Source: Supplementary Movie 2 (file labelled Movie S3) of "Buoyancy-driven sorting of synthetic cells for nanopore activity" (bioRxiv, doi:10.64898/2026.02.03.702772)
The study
The authors work with giant unilamellar vesicles (GUVs), cell-sized synthetic lipid vesicles, not living cells. They fill them with a raffinose solution, place them in a lighter glucose solution, and test how membrane pores affect their vertical position.

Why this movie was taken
Two GUV populations, one incubated with the bacterial pore protein α-hemolysin and one without, were mixed 1:1 in a 400 µm high channel. The channel was stored upside-down, then imaged on a light-field microscope. This movie shows one colour channel of the 3D reconstructed time series: the GUVs with α-hemolysin (cyan, membrane dye Atto488-DOPE). The other population is not displayed. Box size 1400 x 1400 x 400 µm. The blue lines are not explained; frame interval and duration are not given.

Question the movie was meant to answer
How are the GUVs of this population distributed over the height of the channel, and does this change over time?

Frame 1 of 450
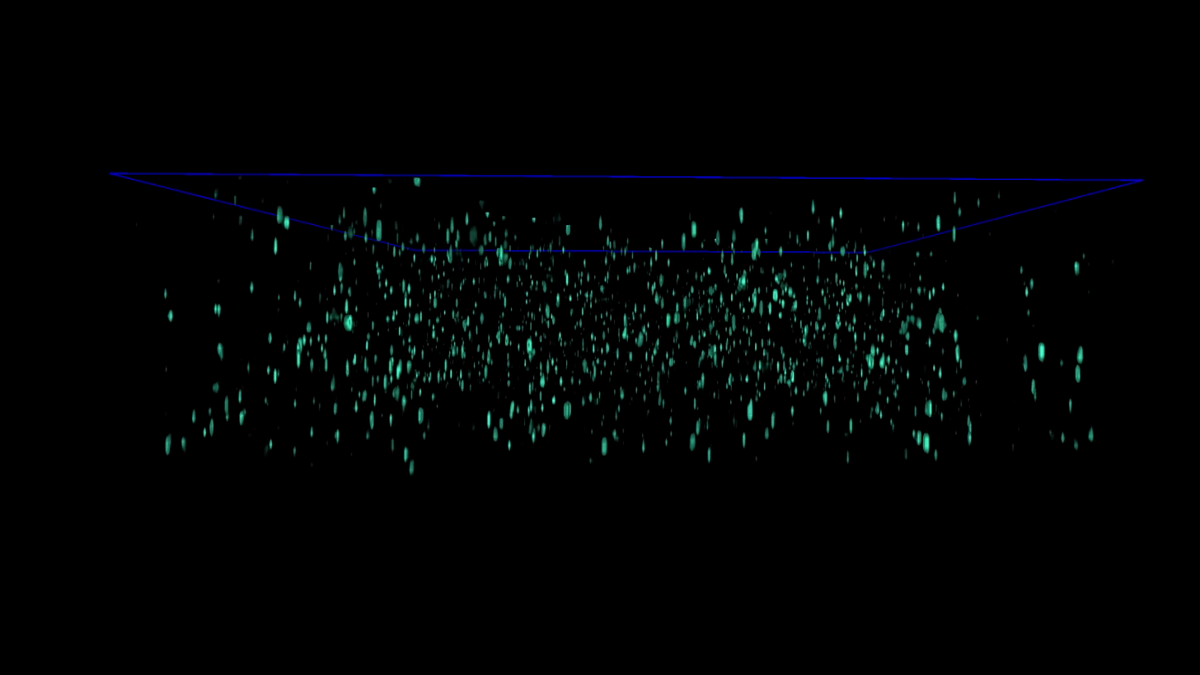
The vesicles in view are cell-sized lipid bilayers that carry raffinose into a lighter glucose solution. An intact bilayer passes these sugars very slowly, so a vesicle without pores should stay heavier than its surroundings and sink, faster if it is larger. α-Hemolysin is known from other work to assemble into a heptameric channel about 1.4 nm wide at its narrowest, enough for both sugars to diffuse through. Raffinose can then leave and glucose enter until the densities match and gravity has little net pull. Upside-down storage should collect any still-heavy vesicles at the ceiling, so that righting the channel starts them falling together. The experiment therefore uses vertical position as a readout of membrane permeability.

In this frame the α-hemolysin-treated vesicles, seen through Atto488-DOPE in their membranes, are scattered through much of the channel height, with no obvious dense layer at ceiling or floor, though the perspective view blurs exact heights. That fits vesicles whose pores have already largely equalised their density, but one frame cannot exclude a population caught mid-fall. Their vertically stretched outlines probably reflect poorer axial resolution in the light-field reconstruction, not deformed membranes. The dye marks lipid, so pore insertion itself is not visible.

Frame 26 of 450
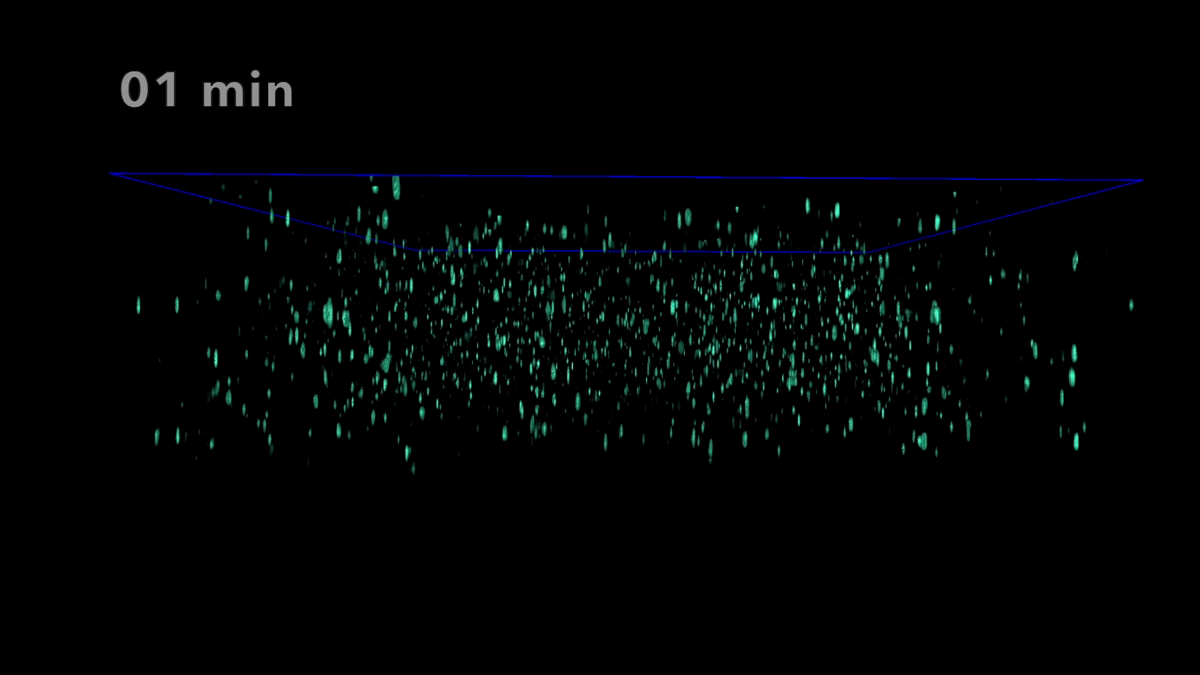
The α-hemolysin vesicles keep their broad spread in height, and no front of membranes descends toward the floor. Far more of them rise than sink: most vesicles that can be followed move gently upward, by several micrometres per minute, both above and below mid-height. Motion toward or away from the viewer would shift those two halves in opposite directions, so this is probably real upward flow carrying near-neutral vesicles. Raffinose cannot make them buoyant; fluid may be rising to replace what heavier vesicles, including the undisplayed pore-free ones, push aside as they fall.

A few vesicles sink against this. One of two large vesicles at mid-height, which comes into view early on, is already moving down while its neighbour holds its level, so it probably still holds excess raffinose. One larger vesicle beside the ceiling shows more of its outline below the boundary, perhaps entering the imaged volume from above because it too is heavy.

The clock, once it appears, reads 01 min throughout, so this is a short interval. The general rise weakens the mid-fall explanation but does not rule out slow settling by some vesicles.

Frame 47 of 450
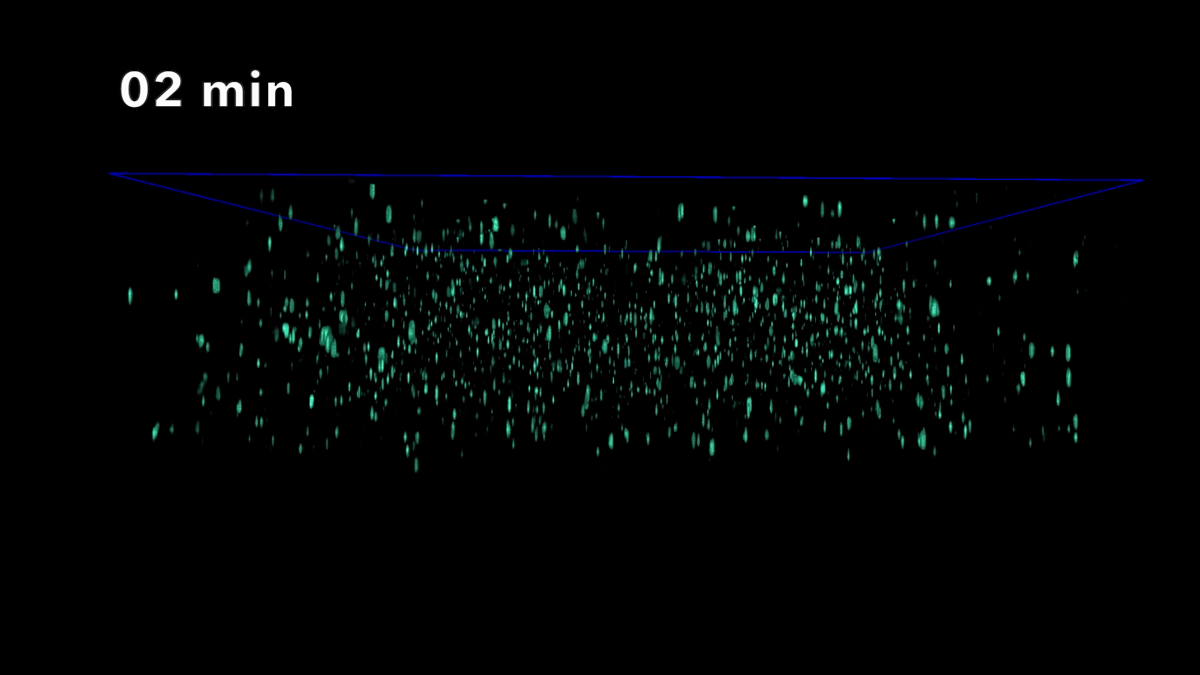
Most α-hemolysin vesicles stay suspended through the channel height as the clock reaches 02 min, so as a population they still behave as if nearly density-matched. No general front descends, and the gentle rise continues across much of the channel, probably carried by weak flow.

A minority behaves differently. The large mid-height vesicle sinks steadily over this interval at roughly 1 µm per second, while a fairly large neighbour beside it holds its level. Local flow should carry both similarly, so the sinking vesicle probably still holds more raffinose. It may have fewer functional pores, or its larger volume relative to membrane area may slow sugar exchange; larger vesicles also sink faster for the same density excess. Even so, an intact vesicle this large, some 20 µm across, should fall several times faster, so it has probably already lost much of its excess.

The large vesicle at the ceiling also appears to move down and clear the boundary, consistent with the earlier idea that it was still heavy. The pores therefore seem to have equalised the vesicles unevenly.

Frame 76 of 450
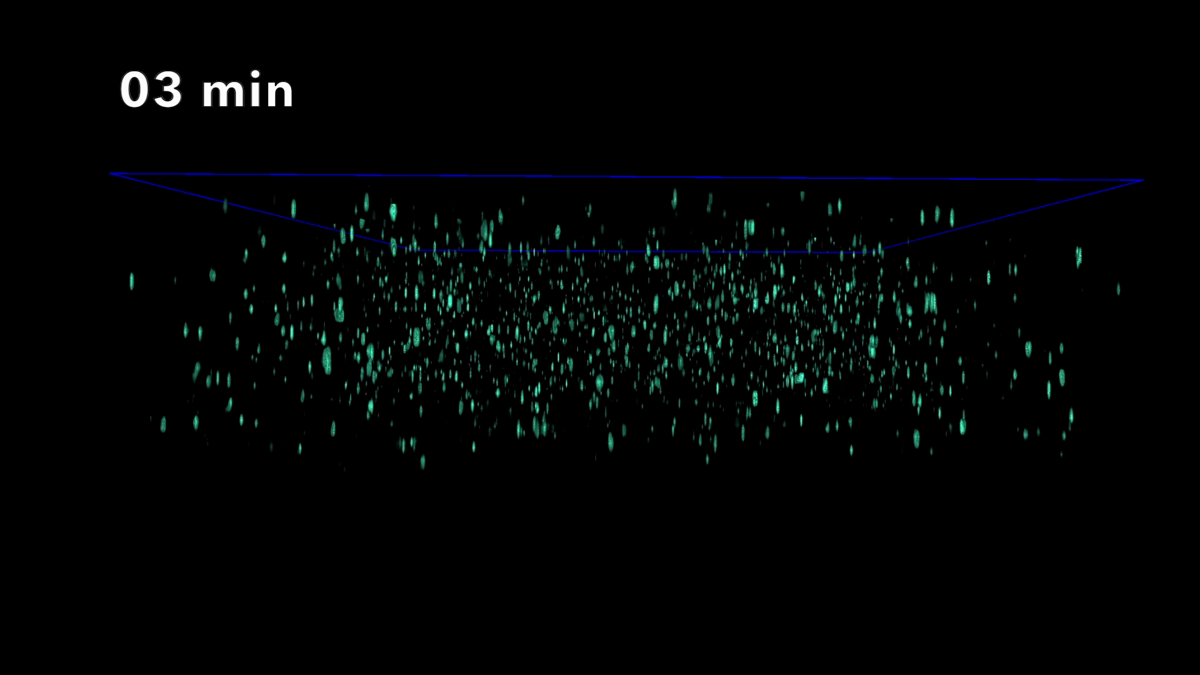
The α-hemolysin population remains suspended through the channel height as the clock reaches 03 min. No general descent or growing floor layer appears, as expected if raffinose–glucose exchange has left most vesicles close to the outside density.

The large mid-height vesicle noted earlier continues to sink, while its fairly large neighbour rises slightly. Another large vesicle toward the opposite side holds its level. Size alone therefore does not make these vesicles sink; the sinking one probably retains more raffinose, perhaps because it has fewer working pores. Its fall has not obviously stopped, so any remaining sugar exchange has not yet removed the excess density.

Several vesicles near both side edges shift slightly upward. Raffinose-loaded vesicles should not float in glucose, so weak flow probably lifts them, although perspective could contribute. Some outlines dim and return between frames, which more likely reflects reconstruction than membrane rupture.

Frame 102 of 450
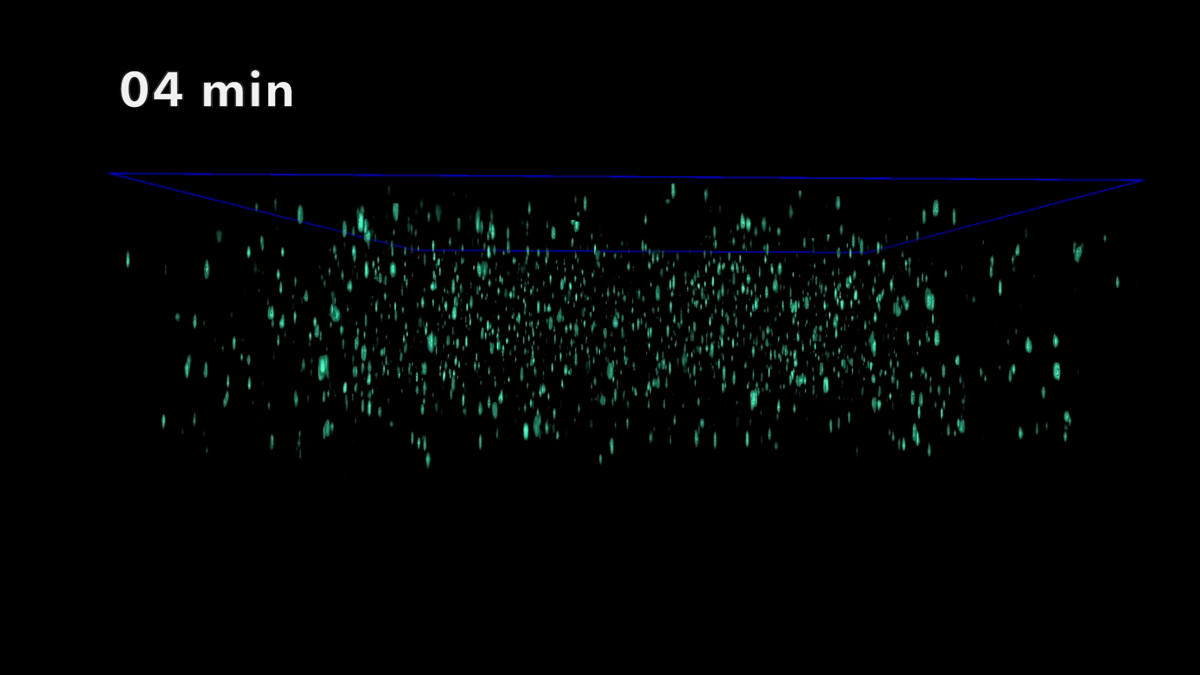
The α-hemolysin population still shows little net settling as the clock reaches 04 min. Vesicles occupy the channel from just below the ceiling to its lower part, and no floor layer builds up. That is what near-complete raffinose–glucose exchange predicts.

The large mid-height sinker now brakes. It drops to about a quarter of its earlier speed while still well above the floor, and its neighbour holds level as before. Only the treated population's dye is evident on it, so its pores have probably let out enough raffinose for its excess density to fade, although a change in local flow could contribute.

At one side, a few vesicles just below the ceiling sink steadily, one clearly faster than its close neighbours. The fast one also shifts slightly outward; moving away from the viewer should carry it inward, so perspective alone is a poor explanation. In the companion channel about a third of the clear sinkers also carry the pore-free population's dye, against about a tenth expected from chance overlap. Some are therefore probably pore-free vesicles showing through, or membranes shared by both populations, not treated vesicles short of pores.

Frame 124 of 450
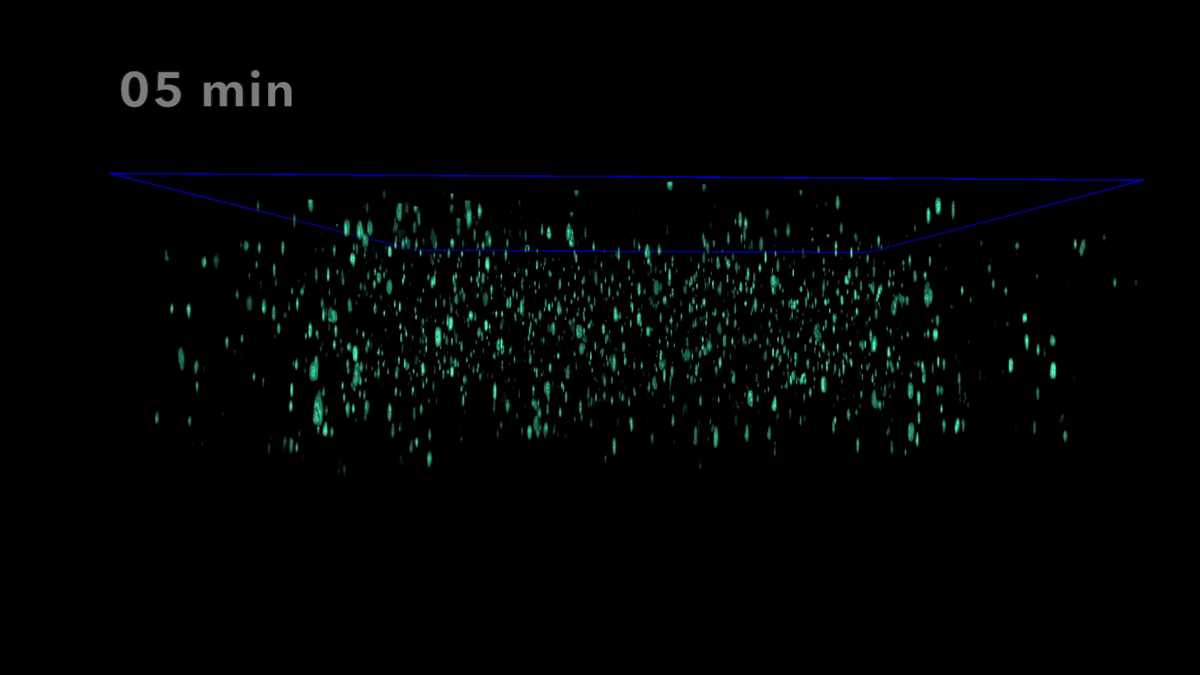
Most α-hemolysin vesicles remain suspended as the clock reaches 05 min. Membranes still span the channel height, and no front descends or floor layer grows, as expected if sugar exchange has largely removed their excess density.

The exceptions continue. Near one side, a dim vesicle sinks steadily from the upper channel while a brighter one beside it rises slightly, until the two sit level. If they are also close in depth, which the projection cannot show, a shared flow can hardly explain opposite motion, so the sinker is probably denser. In the companion channel more than half of the clear sinkers now also carry the pore-free dye, against a quarter of the vesicles that hold level. Many sinkers are thus probably pore-free or mixed membranes, for which sinking is expected.

Above them, another vesicle gradually shows more of its outline below the ceiling, apparently entering the imaged volume from above. The earlier large sinker now barely descends, as if nearly density-matched. A second large vesicle appears beneath it without a visible fall, more likely by drifting into the reconstructed volume.

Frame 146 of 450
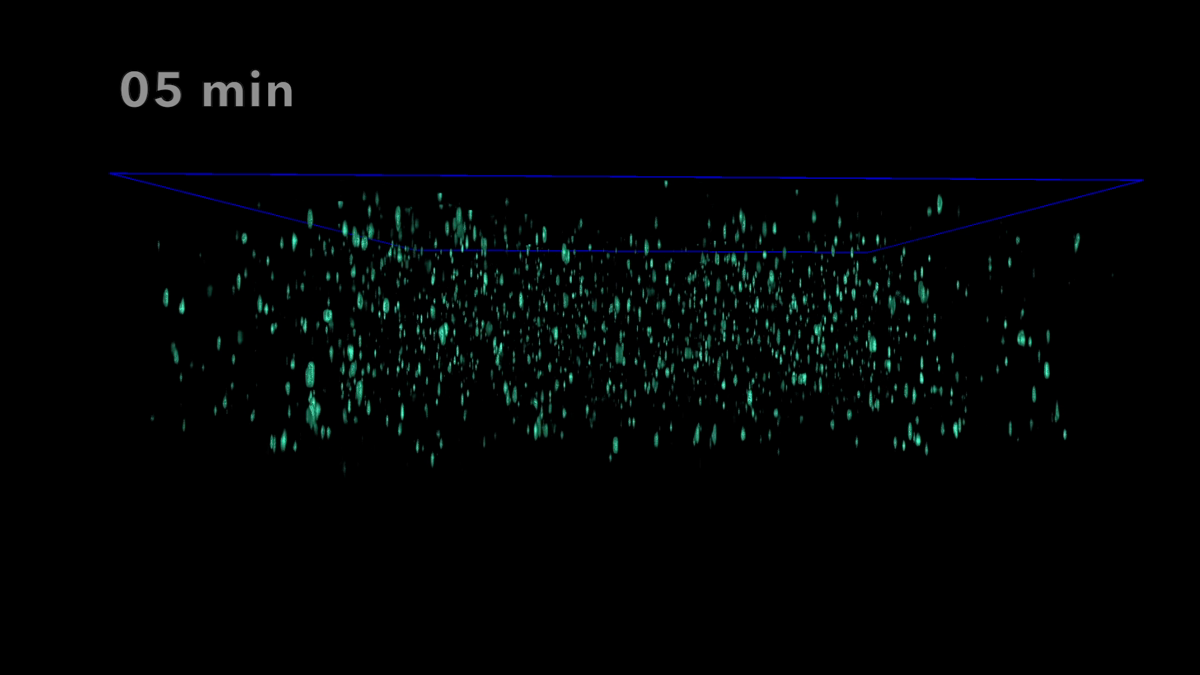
Most α-hemolysin vesicles hold their height while the clock stays at 05 min, so they remain close to density-matched, and there is still no sinking front or growing floor layer. The large vesicle that appeared low in the channel now stays level beneath the earlier sinker, which hardly moves. With their large volumes, both should sink readily if they kept much excess raffinose, so sugar exchange has probably equalised even these.

A few smaller vesicles on the same side behave otherwise. One in the upper channel sinks steadily past neighbours that hold level, including a larger, ring-shaped vesicle. Another below the ceiling falls until it is nearly level with a vesicle beside it that barely moves. Sinking is thus separate from size. It goes instead with membrane identity: about three quarters of the clear sinkers also carry the pore-free dye in the companion channel, against a fifth of those that hold level. These are probably pore-free or mixed vesicles that still hold raffinose, though flow at different depths could contribute. Some vesicles at the outer edge rise slightly, which heavy vesicles would not do without an upward flow.

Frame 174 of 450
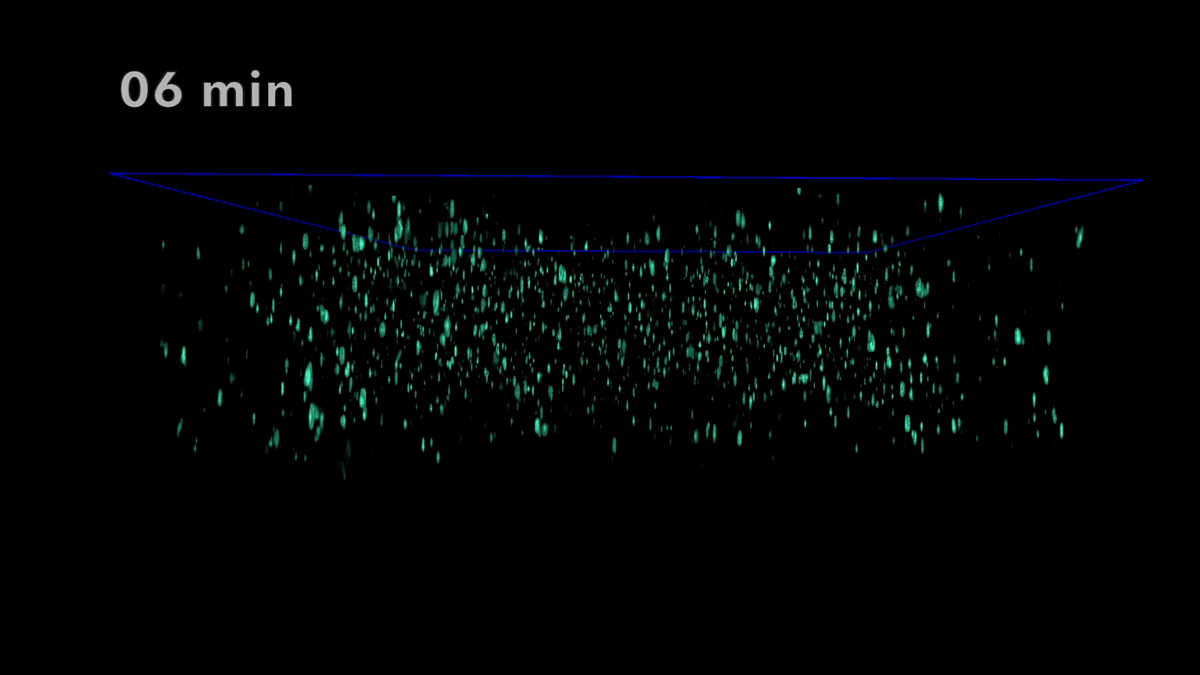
Most α-hemolysin vesicles remain suspended as the clock reaches 06 min. They still occupy most of the channel height without a descending front or growing floor layer, which is what largely completed raffinose–glucose exchange predicts.

A heavy minority is still falling, at different rates. Near one side of the upper channel, one vesicle sinks steadily while a nearby one sinks more slowly and the large ring-shaped vesicle below them stays level. Another vesicle just below the ceiling shows more of its outline as it descends toward a neighbour that barely moves, again resembling a heavy vesicle leaving the ceiling. Most clear sinkers, including the steadiest one, also carry the pore-free dye, so their graded speeds more likely reflect different sizes and local flow among pore-free or mixed vesicles than graded pore numbers. Vesicles with only the treated dye mostly hold level or rise.

At the outer edge, two vesicles rise slightly, then fade from view in turn. They probably drift out of the reconstructed region; lysis cannot be excluded, but no membrane visibly breaks.

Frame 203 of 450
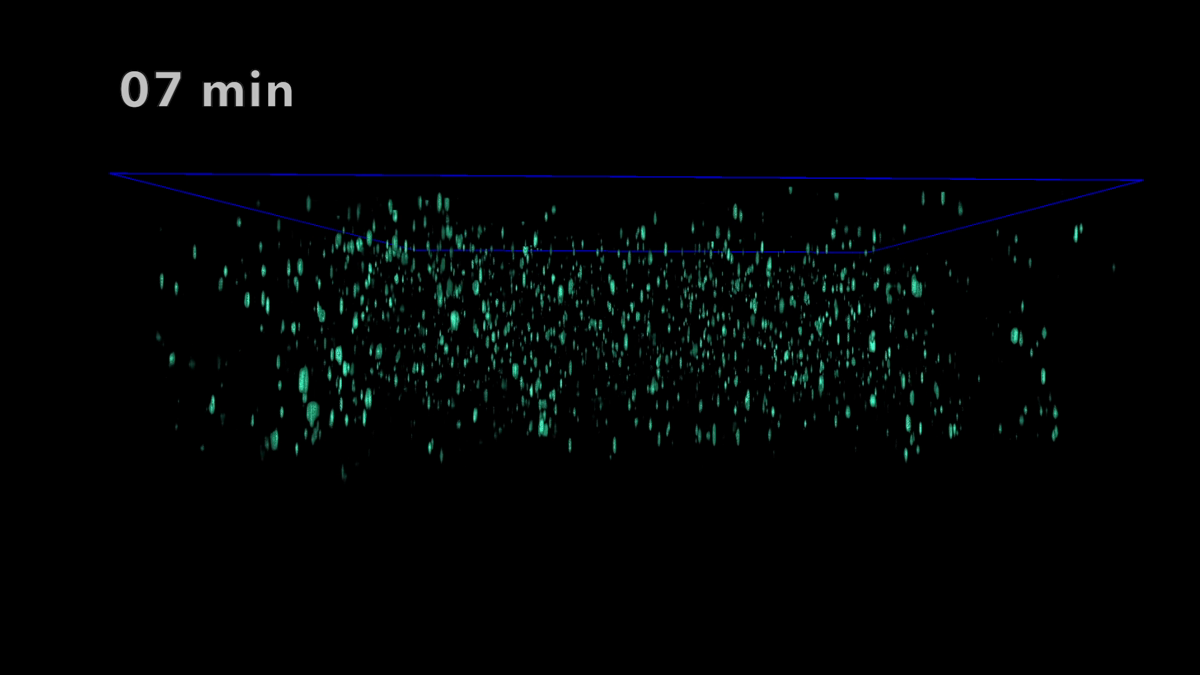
The α-hemolysin vesicles remain spread over the channel height at 07 min. There is still no descending front or growing floor layer, so sugar exchange has probably removed most of their excess density.

The heavy minority remains visible. In the upper channel, a large, dim vesicle sinks steadily while a compact, bright one below it rises very slightly, narrowing the gap between them. The dim vesicle is about twice as strong in the pore-free dye as in Atto488-DOPE, so it is probably a pore-free vesicle showing faintly here, and its steady fall is what an unpermeabilised membrane full of raffinose should do. Lower down, the large pair stays almost level, with only a slight slip.

Some vesicles near the side edges drift one way while others further in drift the opposite way. This fits a weak circulation differing with depth, which could also account for small vertical shifts. The ring-shaped vesicle holds its level, then its membrane signal fades; loss from the reconstruction is likelier than lysis, but neither is proven.

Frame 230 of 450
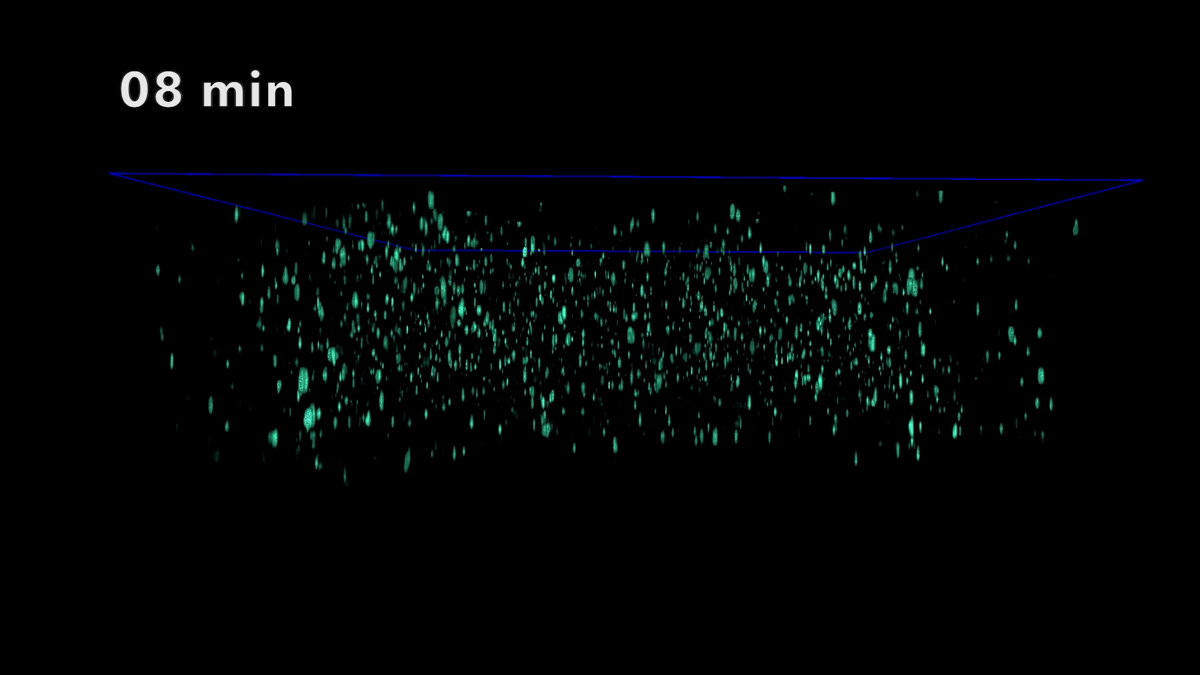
The α-hemolysin vesicles remain suspended across the channel height at 08 min, with no descending front or growing floor layer. Most of their raffinose excess has therefore probably been lost by exchange with glucose.

Three vesicles in the upper half near one side are still sinking, each steadily but at its own rate. The lowest falls fastest and closes on a similarly large vesicle that holds its level. None clearly slows. Most sinkers on this side also carry the pore-free dye, so their contents probably cannot exchange, and the treated-only vesicles around them do not share the fall.

Three vesicles closer to the same edge rise, including one that starts level with a sinking vesicle further in. This repeated pattern, up at the edge and down further in, fits a weak circulation, so flow may account for part of the descent.

A fairly large vesicle emerges low in the channel late in the interval and immediately sinks, at about 1 µm per second. It too carries both dyes, so it is probably another vesicle that kept its raffinose.

